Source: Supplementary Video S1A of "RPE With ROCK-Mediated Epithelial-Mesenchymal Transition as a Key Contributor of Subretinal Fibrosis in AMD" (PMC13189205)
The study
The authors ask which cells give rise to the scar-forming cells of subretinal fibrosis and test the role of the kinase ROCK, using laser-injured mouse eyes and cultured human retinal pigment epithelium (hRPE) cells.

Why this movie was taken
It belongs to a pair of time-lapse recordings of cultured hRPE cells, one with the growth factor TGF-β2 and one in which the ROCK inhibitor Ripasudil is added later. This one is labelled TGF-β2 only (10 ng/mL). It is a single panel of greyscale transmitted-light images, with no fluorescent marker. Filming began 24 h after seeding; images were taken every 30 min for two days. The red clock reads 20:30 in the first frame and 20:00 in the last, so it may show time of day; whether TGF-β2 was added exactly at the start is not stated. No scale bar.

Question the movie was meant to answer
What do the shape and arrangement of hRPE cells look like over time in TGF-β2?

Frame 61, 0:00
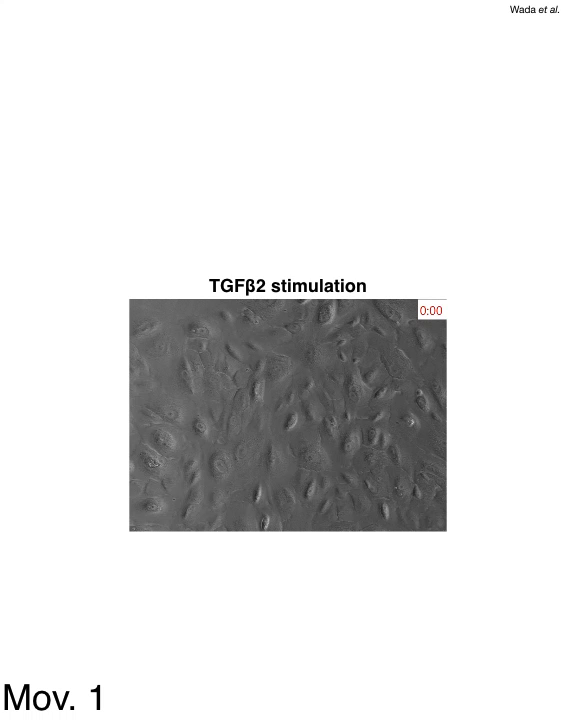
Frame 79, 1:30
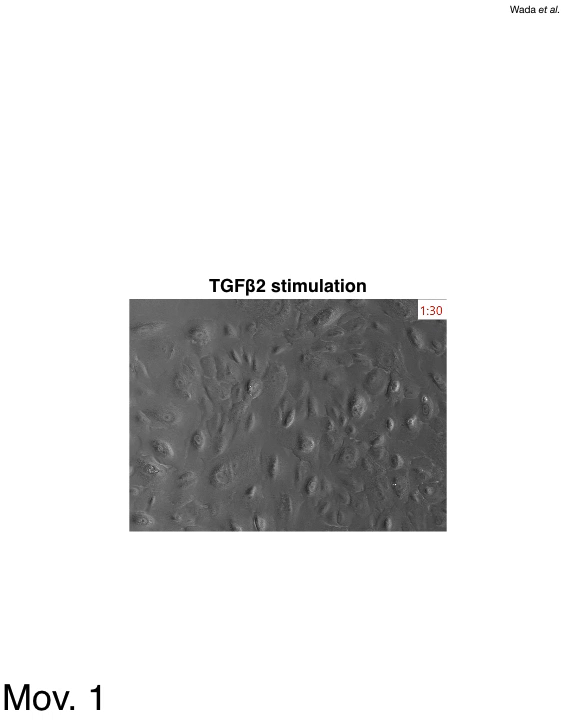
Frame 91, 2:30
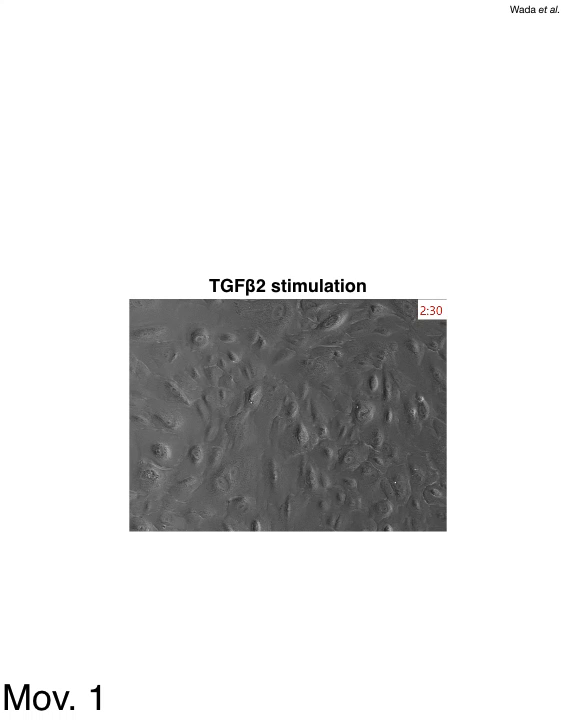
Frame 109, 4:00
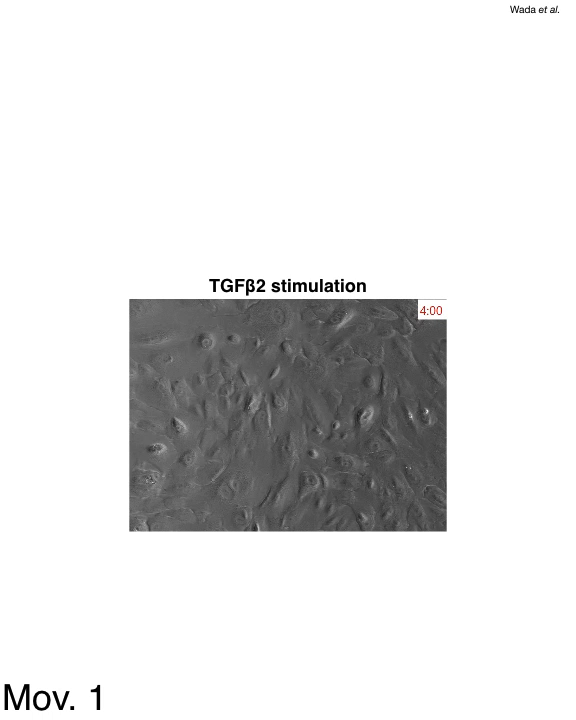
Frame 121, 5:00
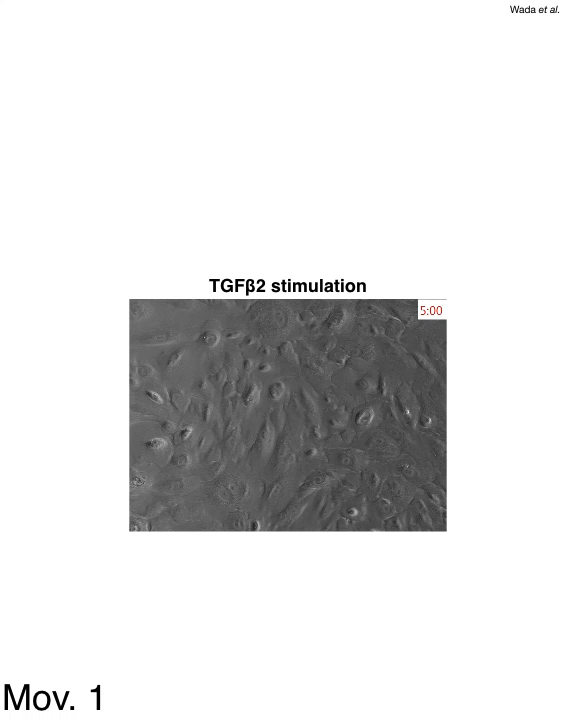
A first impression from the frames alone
Aligned cells come to curve around a granular cell that hardly moves for 20 hours. Seen: a cell carrying bright granules can be picked out at the centre in most exposures from 0:00 to 19:30. By eye it moves little while neighbours crawl, contract and respread. From 16:30 to 18:30 long ridges run past it and bend around it. Established: crowded elongated cells in culture order like a nematic, and curved patterns have defects at their cores. Inference: the anchored tall cell may act as an obstacle or tension anchor that pins the whorl, so local alignment could rise (about 0.45 to 0.60) while the field average stays flat. That makes patchy conversion partly a matter of where immobile cells sit, not only of which cells respond to TGF-β2.

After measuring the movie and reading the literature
A slow cell in bowed ranks, no whorl
In one filmed field, a granule-filled eye-pigment-layer cell stays near the same spot for 20 hours while long cells beside it line up and bow gently past it, but it sits at no whorl core, and slow cells in general are not where neighbours bend or line up most.

What fails comes first: the proposed anchor has no whorl to hold, and the test across cells does not link slowness to pattern. All of this is one field and one central cell.

A granule-bearing retinal pigment epithelium cell near the centre does look like a fixed point in TGF-β2 while neighbours crawl and lengthen. Tracking supports one cell from 0:30 to 19:30 (38 of 38 steps), ending 12 px from where it began, with excursions to 17 px. It was not anchored from the start: until 6:00 it moved almost as fast as the field, then slowed along with its ring. It ranks in the slowest fifth of bodies in four of four windows.

Cells around it became more aligned, 0.35 to 0.51, against a mean rise of 0.03. The direction of the first reading is right, but about one site in seven rose as much and the best-aligned spot lies some 37 px to the left. Late ridges bow past the cell, in the top few per cent of sites at two of four radii. It is a mild bow: 0.12, where a true core gives 0.74.

On the tightest loop, orientation makes no net turn in 40 of 40 exposures. Wider loops give scattered half-turns, mostly early (3, 3 and 14 of 40), never a full turn, and none from 15:00 to 19:00. Among 36-44 tracked bodies in each of four windows, slow ones were no better aligned than the rest. Bending tracked slowness in one of four windows (rho -0.31, p 0.05) and the opposite in another.

The companion film shows the same field after the dish was handled; the opening still of the TGF-β2 movie is really its 20:30 exposure and must not serve as baseline. The cell stays, yet order around it drops from 0.50 at 21:00 to field level by 23:30. Six ordered sites far from it lose order at a similar pace. So its presence neither preserves nor visibly delays loss of the ranks; whether it exerted tension before the drug is untested.

Best account (inference): a bowed domain of elongated cells in which a slow cell sits, perhaps with weak obstacle deflection. The source paper's opened figures and supplement report shape, genes, closure and proliferation, not orientation. Stationary defects with a discussed core force are in print for myoblasts, and ROCK-dependent alignment for fibroblasts. That immobile cells set where conversion occurs has no support here: there is no conversion marker.

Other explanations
1) Passive charge-neutral obstacle. For: lens-shaped late bow (97-98th pct), rho=-0.31 in the last window. Against: no relation in the other three windows; of 6 slow, thick bodies in the last window bending is 0.13, 0.08, 0.05, 0.01, 0.04, -0.01; only 1 of 3 other granular cells is high. About 0.15.
2) Anchor pinning a whorl core (first reader). For: slow cell, local S rise. Against: no core; slowness unrelated to alignment in 4 of 4 windows (p 0.19-0.53); no slower loss under drug. About 0.03.
3) The cell is slow because its surroundings jam. For: slows with its ring (4.0 to 2.2 px per 30 min), correlated steps. Against: stays slower than the ring. Compatible with the best explanation.
4) Relief shading or selection as the whole account. Shading favours vertical edges (mean director near vertical, S 0.18-0.26); the site and window were chosen by eye and overlapping grid sites make percentiles optimistic. About 0.07.
5) A succession of different cells: not favoured by tracking and zooms.

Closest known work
Nearest: PMC10019763 (opened): myoblast sheets as contractile nematics with stationary +1/2 defects; a local force stalling the core is discussed and judged not to fit. Same: elongated cells, idea of a held core. Differs: real defects, many of them, no single marked cell, not RPE. Left as new here: only a descriptive single case in RPE, a slow cell in a bowed, core-free domain.
PMC10372565 (opened): fibroblasts on ridges imposing +1 patterns; core cells may be isotropic or elongated. Differs: imposed topography.
PMC8478414 (opened): Y27632 or blebbistatin abolishes radial boundary alignment of confined fibroblasts. Same: ROCK-dependent alignment. Differs: micropatterns.
PMC11459176 (abstract only): friction and motility drive nematic order in a model. PMC13189205 (opened): source. No RPE report of an anchored cell at a defect core was found in the searches.

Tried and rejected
Across-body test of slowness against ring order and bending: 12 correlations, 10 with p>0.05, one p=0.04 opposite to pinning, one p=0.05 in favour. Half-charge map with a concentric control: control uninformative, replaced by loop winding with four controls. Drift: rejected. Full-length tracks of three other granular cells: right one breaks (minimum correlation 0.08), left one reaches the edge at 15:00, lower-left weak (0.64), so their long-term stillness is unproven. Frame 1 as baseline: rejected, it is the 20:30 Ripasudil-movie exposure. Not runnable: ablation, many fields, TGF-β2 without drug beyond 20:00. No scale bar, so no micrometres.

